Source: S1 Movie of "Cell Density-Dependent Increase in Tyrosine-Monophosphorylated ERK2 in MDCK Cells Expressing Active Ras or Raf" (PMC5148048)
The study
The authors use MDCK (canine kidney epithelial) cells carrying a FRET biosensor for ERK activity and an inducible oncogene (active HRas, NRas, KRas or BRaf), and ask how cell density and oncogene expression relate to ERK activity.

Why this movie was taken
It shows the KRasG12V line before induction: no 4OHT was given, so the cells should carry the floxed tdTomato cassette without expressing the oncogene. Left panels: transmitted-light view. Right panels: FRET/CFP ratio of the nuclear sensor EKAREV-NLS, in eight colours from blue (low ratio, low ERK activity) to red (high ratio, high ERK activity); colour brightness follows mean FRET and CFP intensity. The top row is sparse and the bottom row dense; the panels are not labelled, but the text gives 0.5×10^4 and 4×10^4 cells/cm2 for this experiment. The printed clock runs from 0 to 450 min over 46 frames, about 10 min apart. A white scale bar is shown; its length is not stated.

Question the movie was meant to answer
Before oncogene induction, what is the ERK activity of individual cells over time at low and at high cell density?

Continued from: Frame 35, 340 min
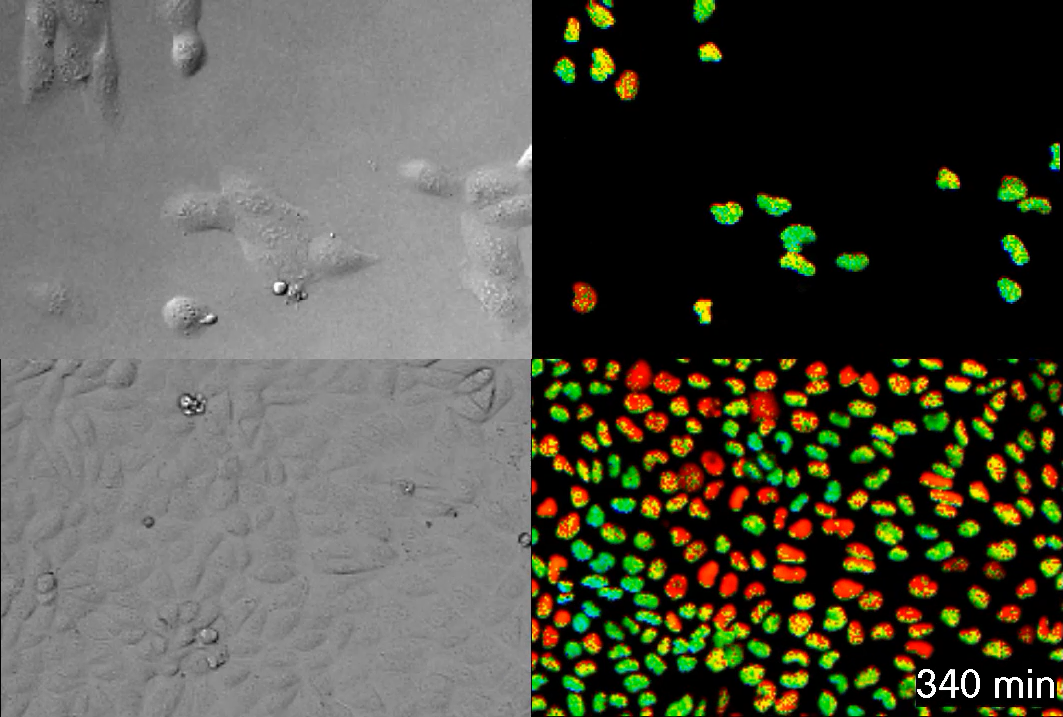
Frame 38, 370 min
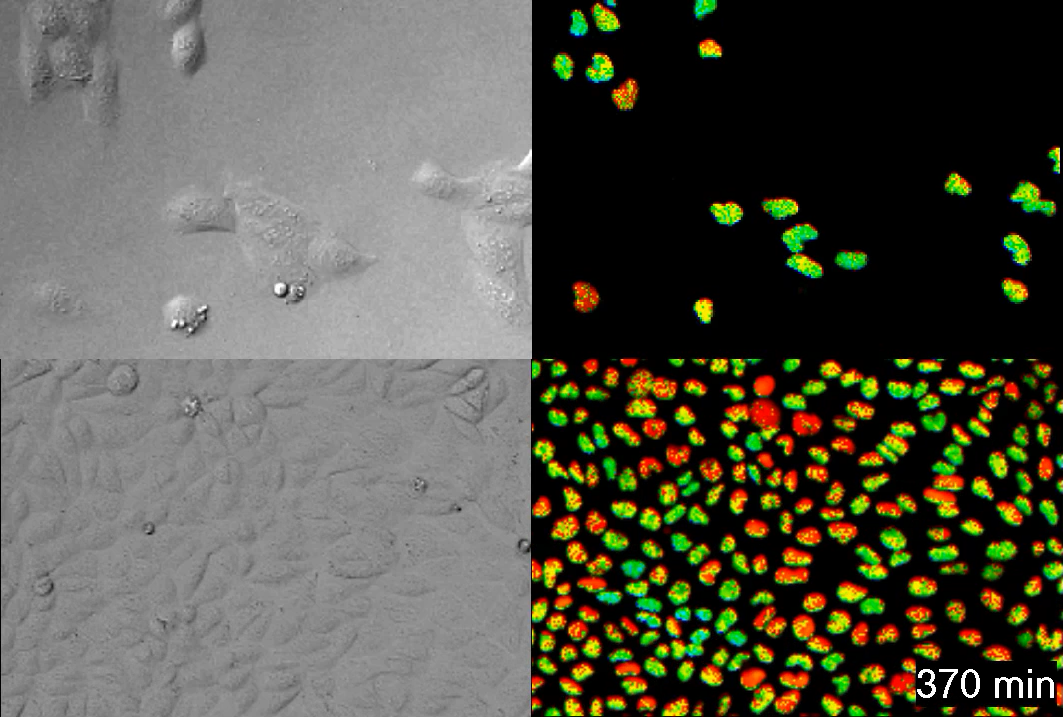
The dense sheet is ending one ERK pulse as another begins. Its formerly intense central territory eases to intermediate ratios, while many low cells on the left rise by 360-370 min, leaving a smaller quiet island below and left of centre. The upper-central quiet band breaks up as scattered cells switch on, so local relay and recovery still fit, but without one sharp front.

Mitosis produces another drop unrelated to the wave. The second broad upper-central nucleus, already mixed at 340 min, is replaced at 350 by two small, low-ratio nuclei, probably daughters; rounded bodies appear there briefly and have flattened by 370. The lower-central daughters flatten too. One daughter of the first upper-central division turns strongly active by 370, about 40 min after dividing and beside low neighbours, so a post-mitotic ERK pulse is likely. One broad nucleus near the top stays high; the other falls only to a mixed ratio by 370, so its division is unconfirmed.

Sparse cells remain asynchronous: the lone cell stays high, one upper-left cell falls to low, and one near the right edge rises.

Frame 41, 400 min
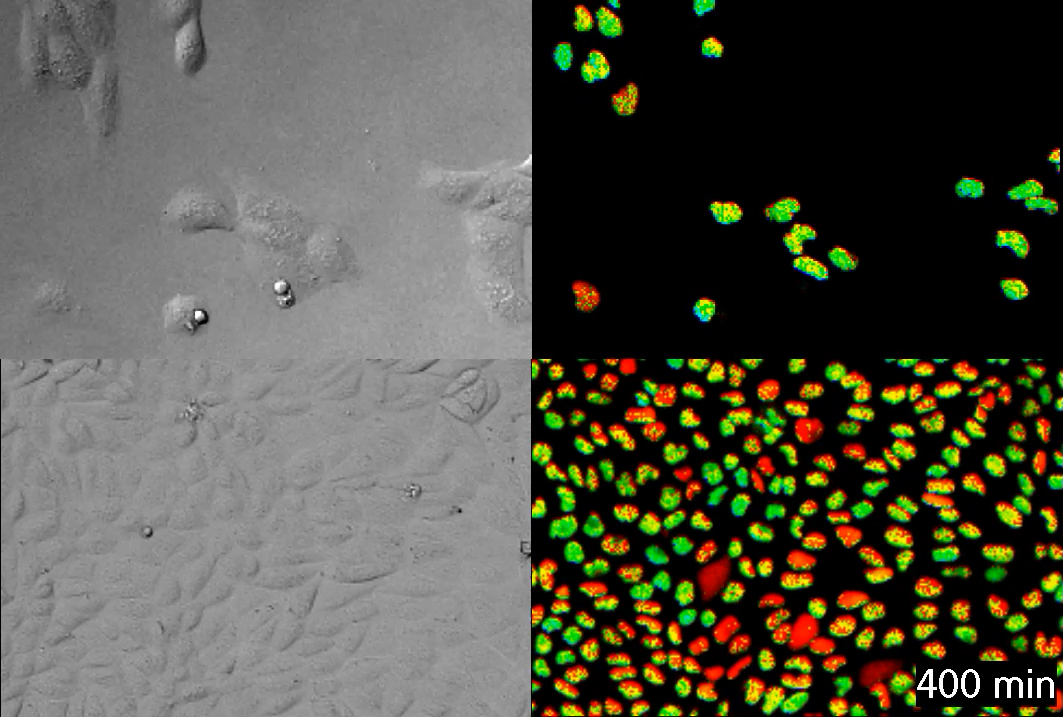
Mitosis now produces the sharpest sensor changes in the dense sheet. Near the top, the cell whose nucleus was mixed at 370 min splits into two rounded bodies by 380 and they flatten, confirming its division. The neighbouring broad nucleus is mixed at 380 and two low-ratio nuclei by 390. Others go the opposite way: three nuclei in the lower sheet become broad and high at 380, 390 and 400 min. The last does so within 10 min, dimming and filling an angular area much larger than a nucleus, as expected if nuclear-envelope breakdown lets the sensor spread through the cell. Their high ratios probably reflect CDK1 rather than ERK.

Daughters of earlier divisions now fire. Both lower-central daughters turn strongly active by 380, and the later upper-central pair follows at 390 and 400, 40-50 min after dividing. CDK1 should be off in these re-formed nuclei, so the rise is probably ERK itself, and sisters need not fire together.

Elsewhere ERK activity shifts locally: lower-central cells switch on and the quiet island shrinks, while cells along the left edge and in the upper-left interior quiet again.

Sparse cells mostly ease down individually, including the newly arrived cell; the lone cell stays high.

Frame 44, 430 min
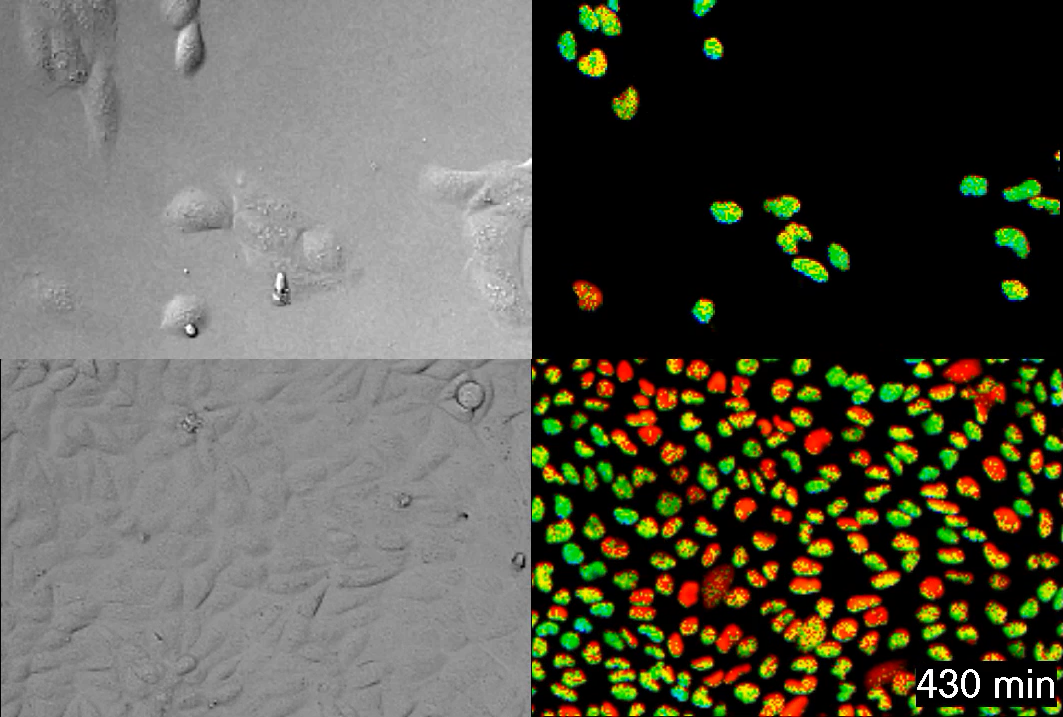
Mitotic cells again produce the sharpest sensor changes in the dense sheet. Two of the three broad nuclei in the lower sheet stay high through 420 min and then fall together to a speckled, mixed ratio by 430. Loss of CDK1 activity at mitotic exit would fit, but no daughters are visible yet; the third stays high. Near the upper right, a nucleus that was already high broadens and dims at 410, and its cell is strikingly round from 420, as expected of mitosis. Another broad, high nucleus appears above it at 420.

Two small, low nuclei in the upper centre, the pair formed by 390, rise to high ratios by 420-430, and a daughter from the 380 min division nearer the top edge does the same. With CDK1 presumably off, this again suggests that ERK reactivates within 30-50 min of division. Elsewhere, cells near the right edge and in the former quiet band switch on without a sharp front, while much of the left edge stays low.

Sparse cells barely change; the lone cell remains high.

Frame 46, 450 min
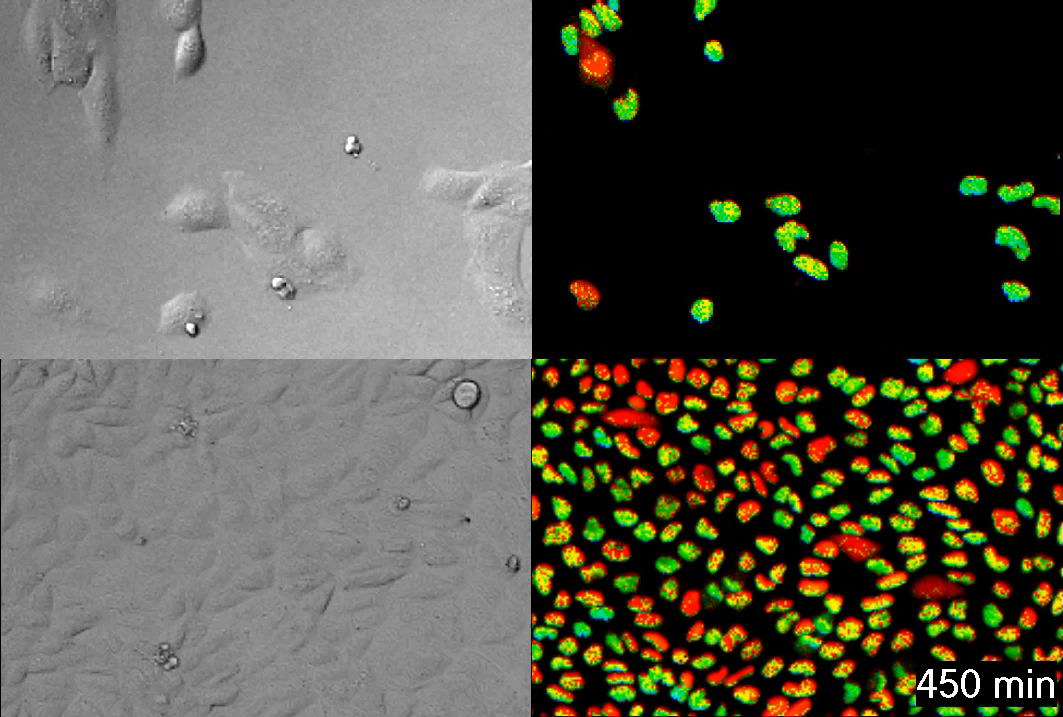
Mitosis dominates this last interval. In the lower dense sheet, all three broad nuclei, the two speckled ones and the third, give way by 440 min to pairs of small, dim, low-ratio nuclei, confirming that their fall was mitotic exit. Three more nuclei broaden and turn high, at upper left and right of centre by 440 and near the centre by 450, probably entering mitosis. The round upper-right cell remains undivided, so its mitosis is unproven.

In the upper-left sparse group, one cell jumps from intermediate to high between 440 and 450 min as sensor spreads dimly beyond its nucleus. Nuclear-envelope breakdown with CDK1 activity explains this better than an ERK pulse. Other sparse cells ease slightly; the lone cell stays high.

Elsewhere in the dense sheet, ERK shifts modestly, without a sharp front. Thus, before induction, crowded cells relay recurrent pulses roughly two hours apart, whereas sparse cells vary mostly individually.

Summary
In MDCK cells, EKAREV-NLS reports the balance between ERK phosphorylation and phosphatase activity in each nucleus. In the dense sheet, ERK activity travels as pulses from cell to cell. An active patch at 0 min faded as neighbours switched on, reaching much of the sheet by 40-70 min and leaving a narrow central front at 110. New waves entered from the left at about 90-110 and 230 min and crossed the centre at about 150-230 and 290-310, advancing roughly one cell every 10 min. Tracked nuclei fired for about 40 min at a median interval of 110 min. Nuclei themselves drifted only about two cell spacings in 450 min, so the signal spread, probably through EGFR-ligand relay, negative feedback and recovery; MDCK waves elsewhere need EGFR ligands (PMC8548211), but none of these was measured here. After about 340 min sharp fronts gave way to scattered activity at a higher overall level. Sparse cells changed individually, mostly easing down, while one lone cell stayed high. Mitosis added broad, dim, high-ratio nuclei from the start, many ending in two low-ratio daughters.

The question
Partly. At high density, most nuclei start low to intermediate (0 min), but individual cells pulse in spreading waves (0-70, 110-310 min), and by 370-450 min most are intermediate to high: nuclei in the lower half of the display range fall from 56% to 2%. At low density, nuclei are mostly intermediate, with slow, unsynchronised changes and a few lasting differences (lone cell, 0-450 min); their typical ratio falls and crosses the dense value at about 200 min. Density therefore affects pattern and timing more clearly than level. The movie shows one field per density, few sparse cells and no published single-cell traces; the colour scale tops out at high ratios, and mitotic nuclei must be excluded. It cannot establish the mean activity of either condition.

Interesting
1. The dense sheet's ratio rises between 0 and 450 min while most sparse cells ease down. Accumulating ligand, crowding, light stress or leaky oncogene expression could contribute. The paper's post-induction movie shows no two-hour rhythm in its dense sheet and its ratio falls, so the rhythm belongs to the uninduced state, at least in these two fields. The rise is fairly clear, its cause unknown. Test with EGFR or metalloprotease inhibitors, parental cells, lower illumination and the tdTomato readout.

2. Mitotic nuclei report high ratios, then fall within about 10-20 min as daughters form. EKAREV responds to CDK1 in MDCK cells even with MEK inhibited (PMC8548211), so this is largely not ERK. At least one daughter then becomes strongly active 30-50 min after division in seven of nine pairs that could be followed, sometimes beside quiet neighbours and often not with its sister. Division may itself trigger an ERK pulse, or recovery may simply meet the next wave. Test with the CDK1-insensitive sensor EKARrEV, MEK inhibition and isolated dividing cells.

3. The lone sparse cell stays high throughout without visible contacts, so sustained activity does not require neighbours. Autocrine signalling, stress or leaky KRas are possible; one cell makes this weak evidence. Most sparse cells in the post-induction movie are similarly high, which keeps leakiness open. Test with EGFR blockade, medium flow and oncogene staining.

